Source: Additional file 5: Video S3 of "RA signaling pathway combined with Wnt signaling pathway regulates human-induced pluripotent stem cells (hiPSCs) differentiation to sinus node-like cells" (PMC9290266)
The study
The authors differentiate human-induced pluripotent stem cells (urothelium-derived line U1) towards cardiomyocytes by switching Wnt signalling on with CHIR99021 for the first 48 h and later off with IWR-1. They then test whether retinoic acid (RA, 0.25 µmol/L, days 5-9) and a second dose of CHIR99021 (3 µmol/L, days 5-7), alone or together, change the type of heart cell formed.

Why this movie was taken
It is one of four videos, one per treatment group, of live cultures on day 20. This is the group "RA+CHIR=0": RA given, no second CHIR dose. The caption does not name the line; U1 is assumed (H9 embryonic stem cells were used in a separate check). The view is a single panel, apparently transmitted light without a fluorescent marker, showing a round bright field on black; it seems to be filmed through an eyepiece, and the whole field shifts in the frame. No scale, clock or frame interval is given.

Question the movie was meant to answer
What spontaneous movement, if any, does the culture show at day 20, where, and with what rate and regularity?

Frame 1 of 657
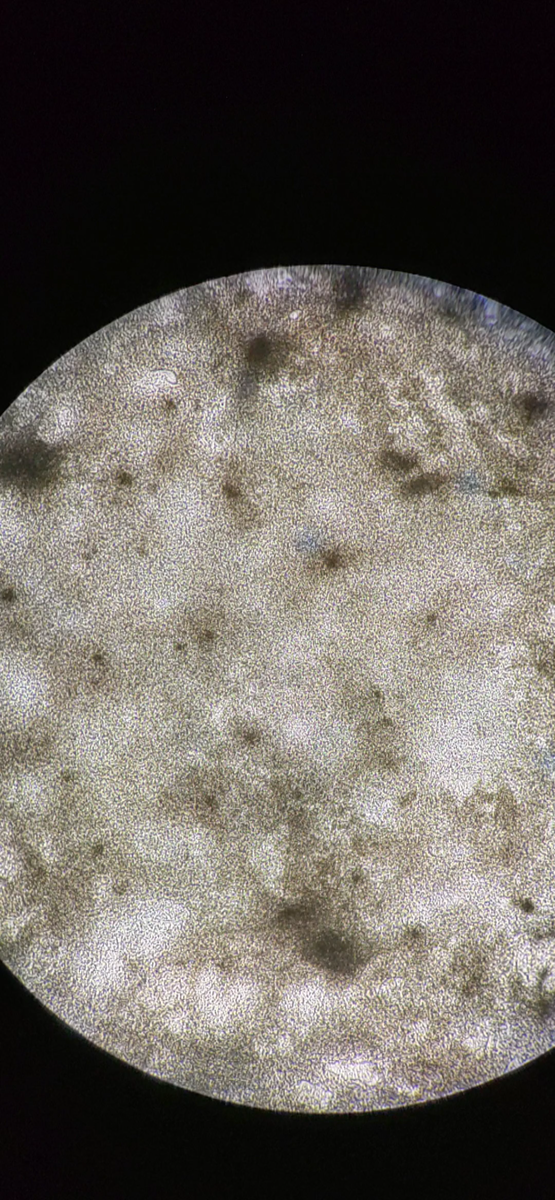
By day 20 this dish should hold heart muscle cells descended from pluripotent stem cells: the first CHIR99021 pulse turned on Wnt signalling to make mesoderm, and IWR-1 then shut it off so that cardiac progenitors could form. In other work, retinoic acid at the progenitor stage acts through its nuclear receptors to favour atrial over ventricular genes; this group received it without a second Wnt pulse, so the movie probes how such cells beat. Immature cardiomyocytes commonly fire on their own, as HCN channels and calcium released from internal stores depolarise the membrane. Each action potential lets in calcium, which triggers further release and shortens the sarcomeres, and gap junctions pass the excitation on, so that coupled cells contract as a sheet.

The cells here form a crowded, nearly continuous layer of uneven thickness, with dense clumps that block the light and are probably piled-up cells or dead material. Without a marker, neither atrial identity nor the share of non-muscle cells can be read, and single cell borders and striations are not resolved. One still frame cannot show whether the layer is contracted, relaxed or quiet; beating would have to appear as repeated local deformation of the tissue, distinct from drift of the whole field.

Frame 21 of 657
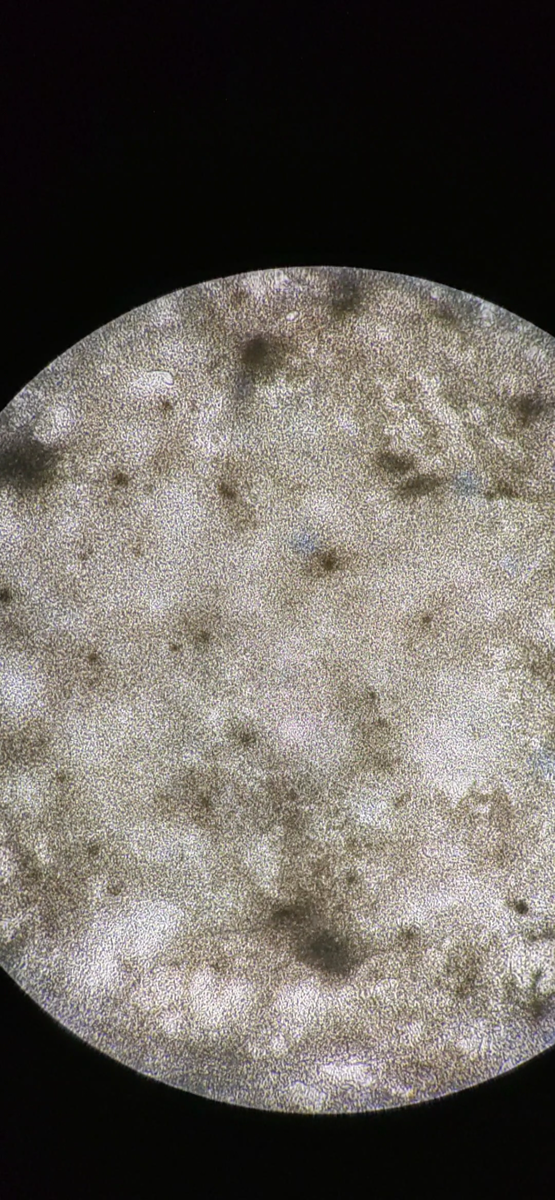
Heart muscle in the layer contracts at the end of this interval. While the whole field drifts and turns slightly with the camera, one patch near the rim, between the ridged area and the small compact clump, jerks against its surroundings about four frames before the end. The tissue on the upper side of the large lower clump follows, and then the middle of the layer. A camera shift would move these places at once; a local pull that reaches neighbours in turn is what coupled cardiomyocytes produce when an action potential lets in calcium, the sarcomeres shorten, and gap junctions pass the excitation on.

The displacement is small, less than one percent of the field width even in the strongest patch, so the dense clumps barely shift and the beat is easy to miss beside the drift. The first few frames contain a camera jolt that hides any earlier beat. One contraction gives a site of strong movement but not yet a rate, and it does not show where excitation began.

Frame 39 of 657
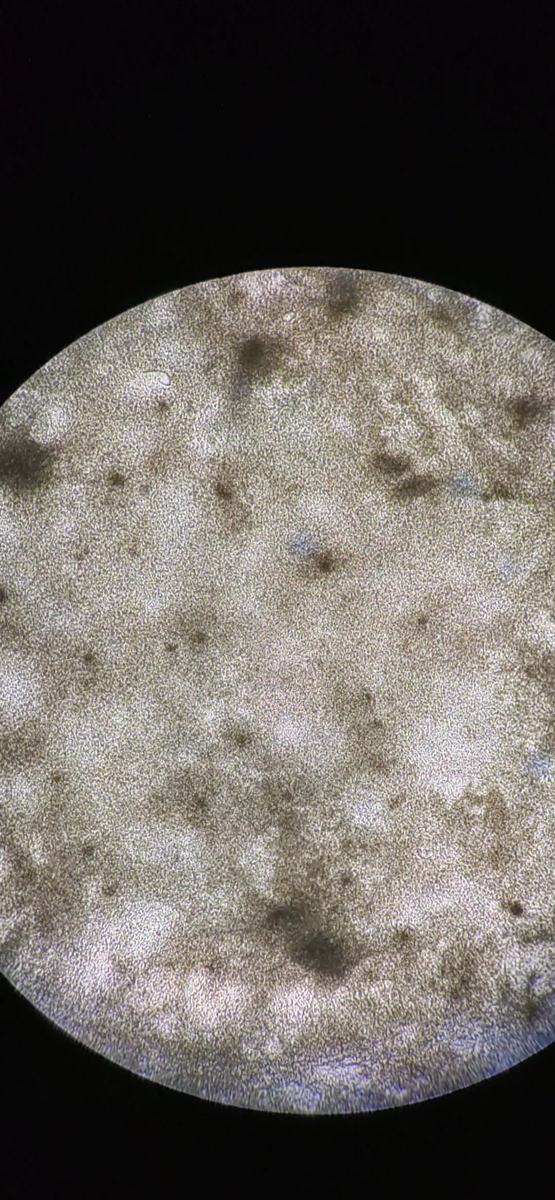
The contraction travels on across the layer and a second one begins. The wave passes the middle of the culture, tugs the tissue on the far side soon after the interval opens, and reaches the upper clump with its trailing strand a few frames later. The rim patch between the ridged area and the compact clump then twitches again, followed by the upper side of the large lower clump. Each place is pulled briefly and recoils, as expected when calcium is returned to the stores and the sarcomeres relax.

The two twitches of the rim patch lie about 18.7 frames apart, or roughly 0.62 s at ordinary video speed, close to 96 beats per minute. The delay from the rim patch to the upper clump is about half a cycle, so the sheet does not contract all at once: while one region shortens, others are already relaxed. That favours cell-to-cell conduction over simultaneous pacing. Slow camera drift and a small rotation continue underneath and account for the shared shift of the clumps.

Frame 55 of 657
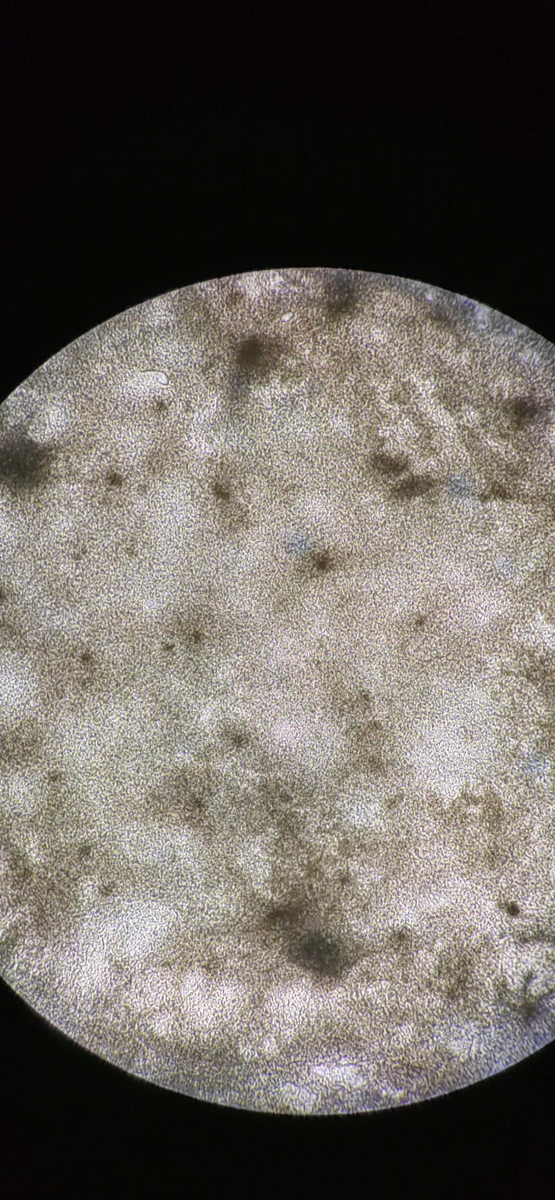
The second wave crosses the layer and a third begins on time. The far side of the culture and then the upper clump are pulled in turn, and the rim patch near the ridged area twitches again at the end, about 18.7 frames after its last beat. The cells therefore keep a steady rhythm of about 1.6 beats per second at ordinary video speed. The paired clumps and the large lower clump look fixed because the wave moves them by only a tiny fraction of their own size.

A weaker movement also passes below the large lower clump and on toward the branched structure near the lower rim before the rim patch fires again. If this repeats, the excitation may be circling the clump instead of starting each time from a pacemaker, but the motion there is faint and one pass is not enough to decide. The rim brightness changes are eyepiece alignment.

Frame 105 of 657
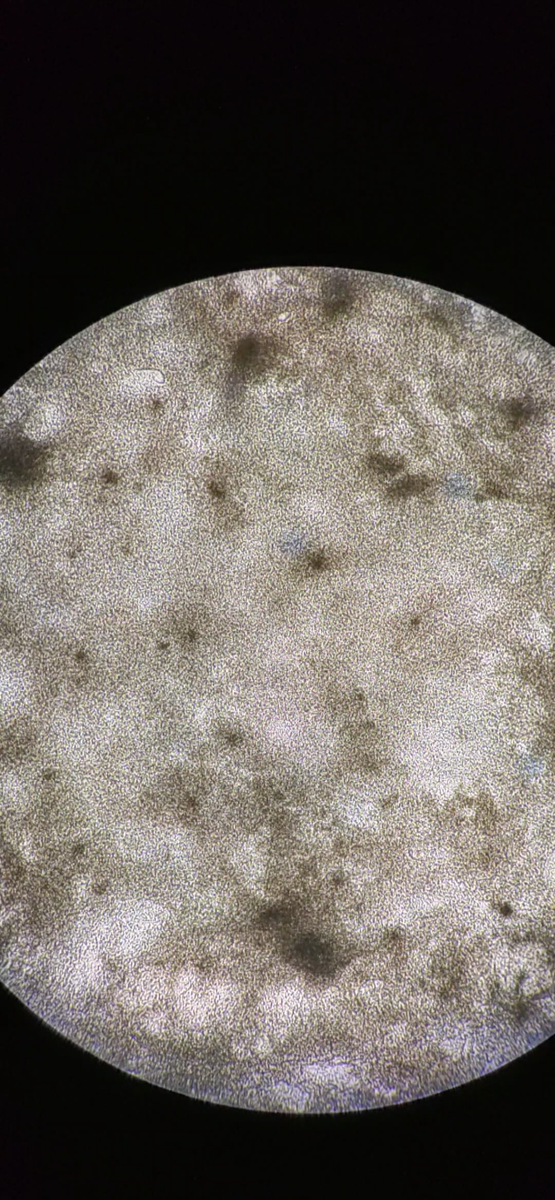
The layer beats on, with the rim patch twitching twice more and a further wave on its way round at the end. The successive beats lie about 18 to 19 frames apart, so the rhythm holds near 97 per minute at ordinary video speed. The strongest place stays the pale patch near the rim, between the ridged area and the compact clump. From there the movement spreads over the upper side of the large lower clump to the middle and far side of the layer, while a branch climbs toward the paired clumps and the upper clump.

Each patch is pulled for only about three to five frames and then rests for most of the cycle. Such brief displacement fits quick sarcomere shortening and calcium reuptake, although a passing wave also makes it look brief, as a patch is first drawn toward the active side and then back again. The slow one-way shift of all clumps is camera drift, and it is much larger than the beat.

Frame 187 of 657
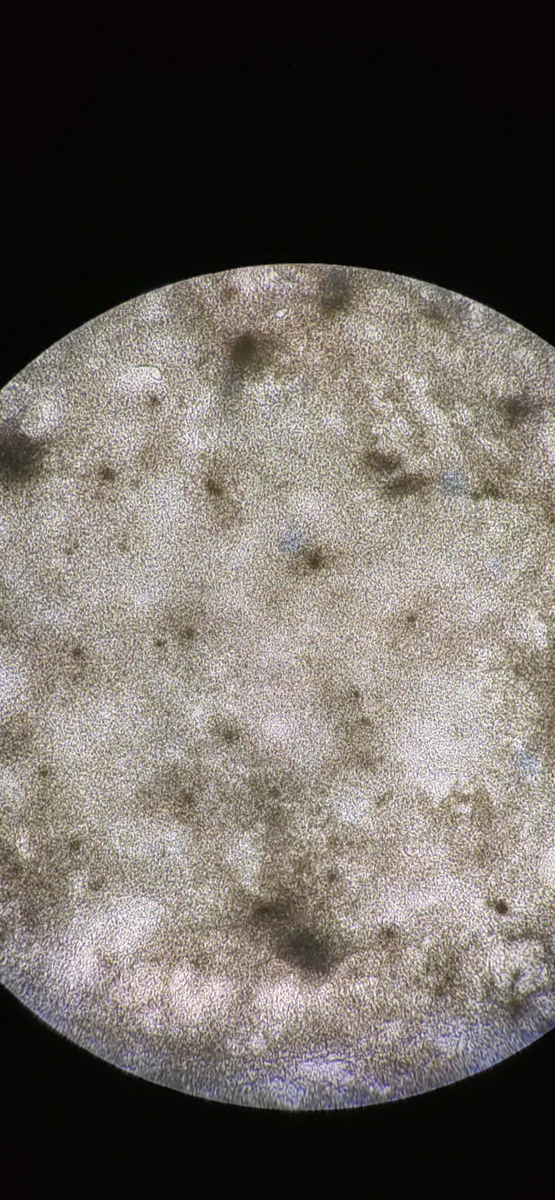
The muscle sheet completes about four and a half cycles here, and the movement keeps to the same circular route. It runs from the rim side of the large lower clump over the clump's upper side, down its far side, below it toward the branched structure, and back to the rim side as the next beat starts. One circuit takes as long as one beat, about 18.6 frames. A wave that returns to its start just as the cells there recover, and sets them off again, is the pattern of re-entry, in which the rhythm is set by the time taken to go round instead of by a pacemaker cell.

The evidence is mechanical, and the lower part of the loop moves weakly, so a pacemaker near the rim with a long detour around the clump is not strictly excluded. A wave from one focus should normally spread both ways around the clump and collide on the far side; the visible motion goes one way. In atrial-like sheets made from human stem cells, slow conduction let rapid pacing start stable rotors (PMC5509676).

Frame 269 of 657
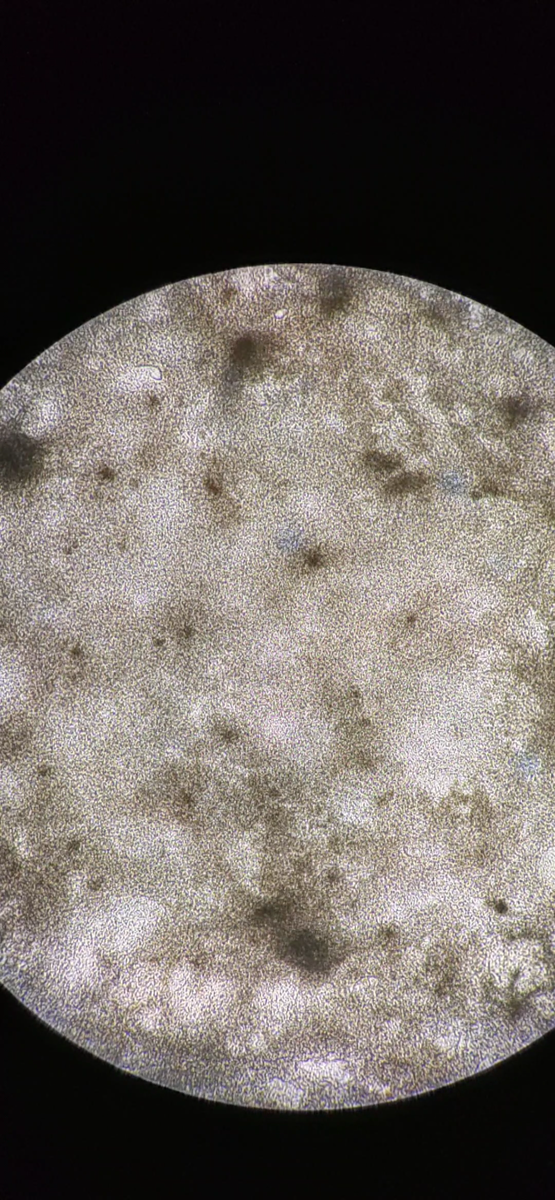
The wave keeps circling, with four more twitches of the rim patch spaced about 18.3 to 18.8 frames apart, so the rhythm is close to regular. The turning point lies in the tissue beside the large lower clump, on the side facing the compact clump. Movement there and in the layer below is the weakest in the culture, while the outer parts of the layer are swept by an arm of the same wave that reaches the ridged area and the upper clump late in each cycle.

The clump may act as an anchor: piled-up, dead or non-muscle material that does not conduct would force excitation to go around it. That is a guess, since nothing here reports excitability, and the clump may simply be stiff and hard to move. The clearer view of the branched structure comes from a fading optical fringe. The lasting arrangement of the clumps argues against sustained contracture, because each pull is followed by recovery.

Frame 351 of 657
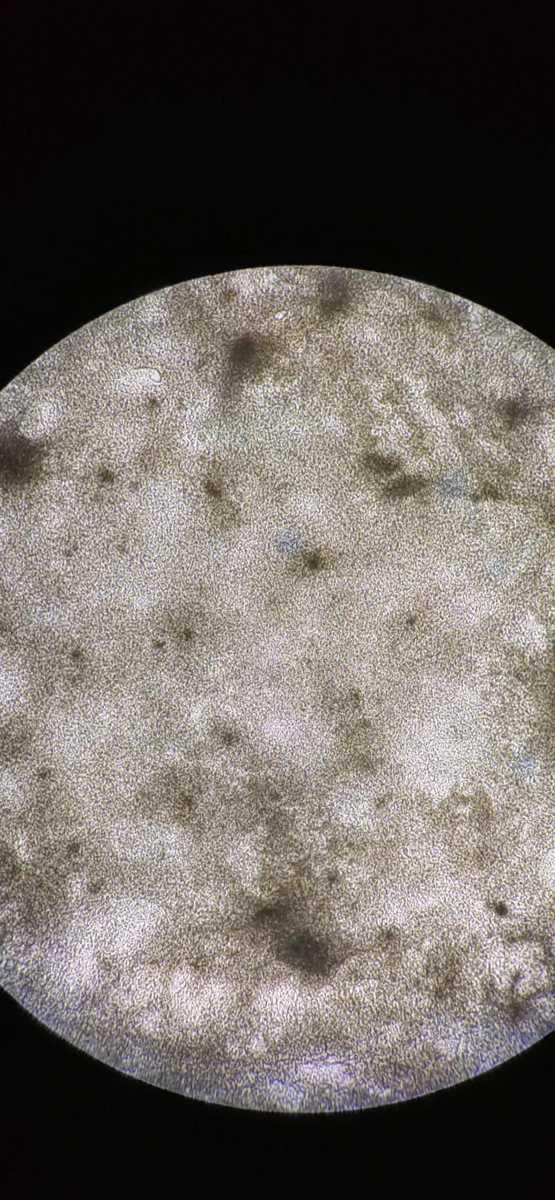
The layer goes through about four and a half more cycles with the same route and spacing, the last twitch of the rim patch falling at the end of the interval. Small clumps in the middle and upper culture do shift more than those near the lower rim, and this is real tissue movement: they are tugged once per beat and recoil, whereas the large lower clump and its neighbours hardly move.

The rate of about 97 per minute, if the film runs at ordinary video speed, would suit retinoic-acid-treated muscle, which in monolayers beat about 28 percent faster than untreated cells in another study (PMC6294072). That comparison explains a pacemaker rhythm, however. If the wave is re-entrant, the rate is set by the length of the loop and the speed of conduction, and retinoic acid would matter through shorter action potentials or altered conduction, not through faster spontaneous firing. The movie cannot show which, nor whether the cells are atrial.

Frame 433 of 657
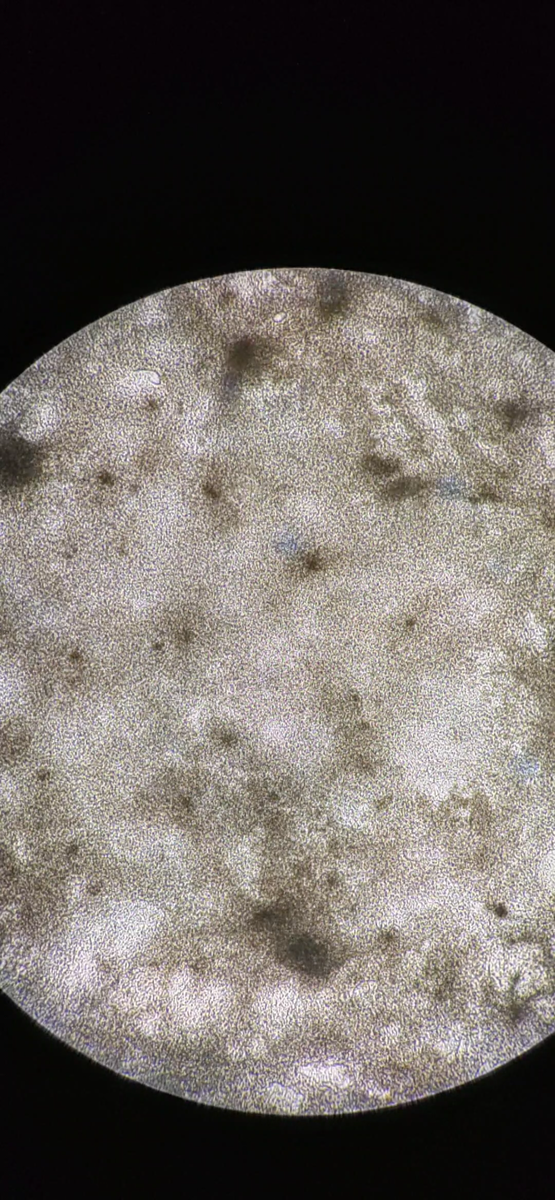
The beating continues without a pause: four more twitches of the rim patch, 18 to 19 frames apart, each followed by the same sweep over the large lower clump and out to the far side and upper culture. The order in which regions move does not change, so the coupled cells conduct the wave along a stable path and no competing pacemaker breaks in.

The pull is weak over most of the layer, about a tenth of a percent of the field width, and several times larger only in the rim patch. Cells there may be more numerous, better aligned or held less firmly, or the layer may be thinner; movement reports force and stiffness together and cannot separate them. Atrial-like engineered muscle made with retinoic acid developed less force than untreated muscle in other work (PMC6294072), which would fit but is not tested here. The slow sideways offset of the upper clumps that remains after each recoil is camera drift or rotation.

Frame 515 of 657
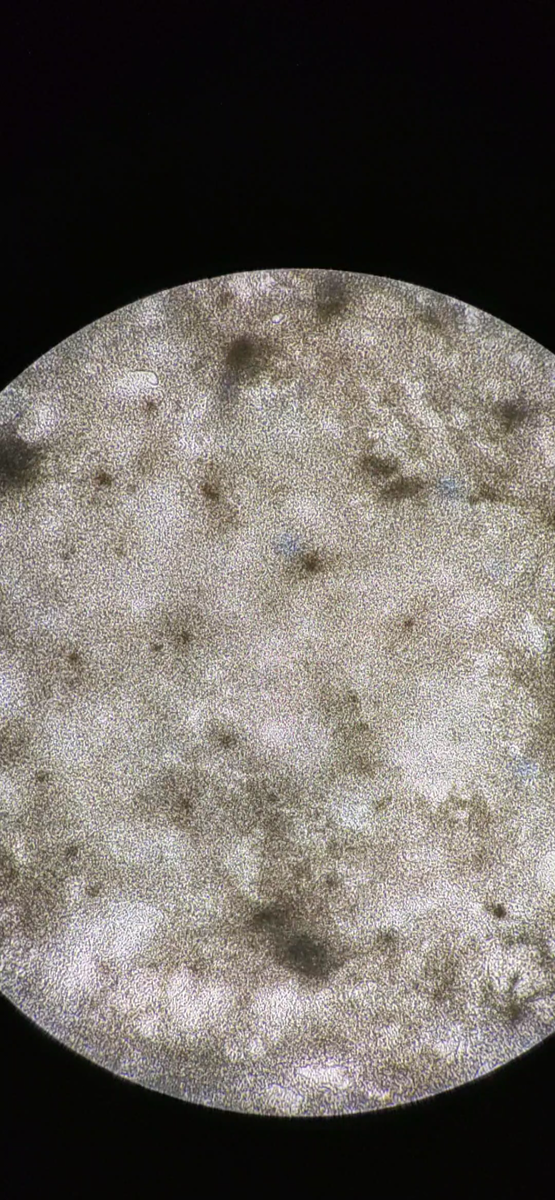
The wave circles on through about four and a half cycles, with beats about 18.5 to 19 frames apart. At any moment only part of the layer is being pulled: when the rim patch shortens, the upper clump is at rest, and when the wave reaches the upper culture the rim patch has already recoiled. A full cycle of about 0.62 s at ordinary video speed leaves each region time to recover before it is re-excited.

That is what a lasting loop needs. In other work, stem-cell-derived atrial-like cells repolarised by about 90 percent in roughly 250 ms, against nearly 500 ms for ventricular-like cells at their own rates (PMC7780813), so a loop of this period would probably leave an excitable gap in atrial-like tissue. Induced rotors in atrial-like sheets turned faster, about every 0.3 s (PMC5509676); a slower circuit could mean a longer path around the clump, slower conduction, or both. Without a scale or voltage signal these cannot be told apart.

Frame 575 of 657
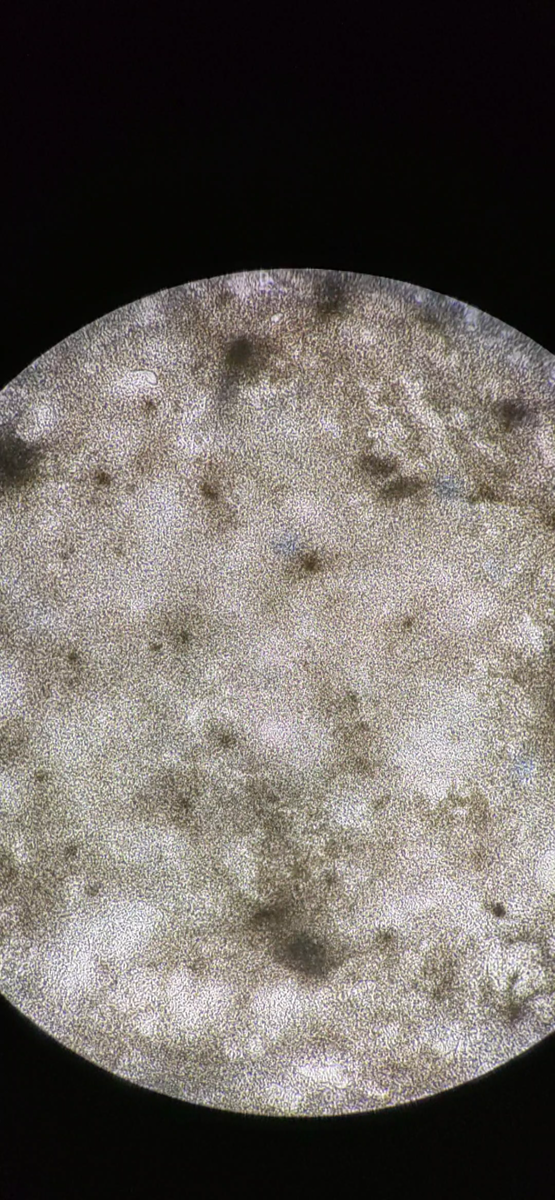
The layer beats four more times at the same spacing of about 18.4 to 18.9 frames, with the rim patch leading the upper side of the large lower clump, the middle and the far side in turn. The tissue around the ridged area and the paired clumps is drawn in a little later and more weakly, about a third of a cycle after the rim patch, so the paired clumps keep almost the same spacing even though the muscle around them is active.

A rhythm this steady, with no dropped beat or change of route, fits a wave fixed to one path better than several pacemakers taking turns. A single regular pacemaker could be as steady, so regularity alone does not prove re-entry; the one-way circuit around the clump is the stronger evidence. The crisper ridges and dimmer rim change without reversing and reflect focus or eyepiece alignment.

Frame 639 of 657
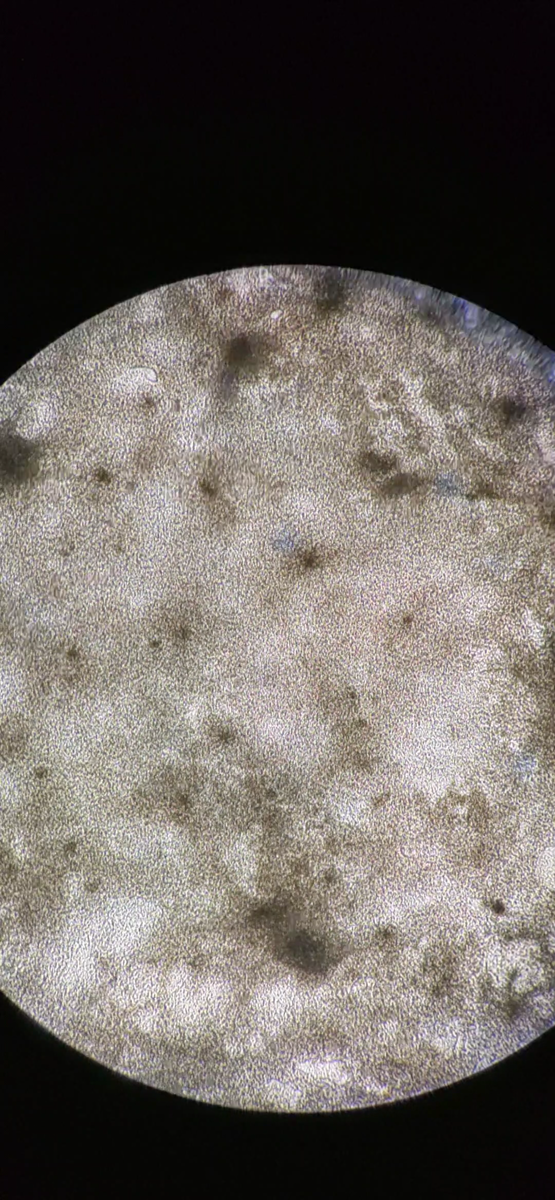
The muscle sheet beats three more times, and by the end the wave from the last beat has reached the far side and upper culture while the rim patch recoils. About 34 twitches of the rim patch have now passed, with a mean spacing of 18.6 frames and a beat-to-beat spread of about 0.3 frames, little more than the uncertainty of following such small motion. At ordinary video speed this is close to 97 beats per minute, with no missed beat, pause or trend large enough to trust.

The route has also held: over the upper side of the large lower clump, down its far side, below it and back, with an outer arm sweeping the rest of the layer. A self-sustaining circuit explains both the constant rate and the constant path. The blur of the lower paired clump and the shared shift with the field edge at the end are camera movement, separate from the beat. The identity of the cells remains unknown without markers.

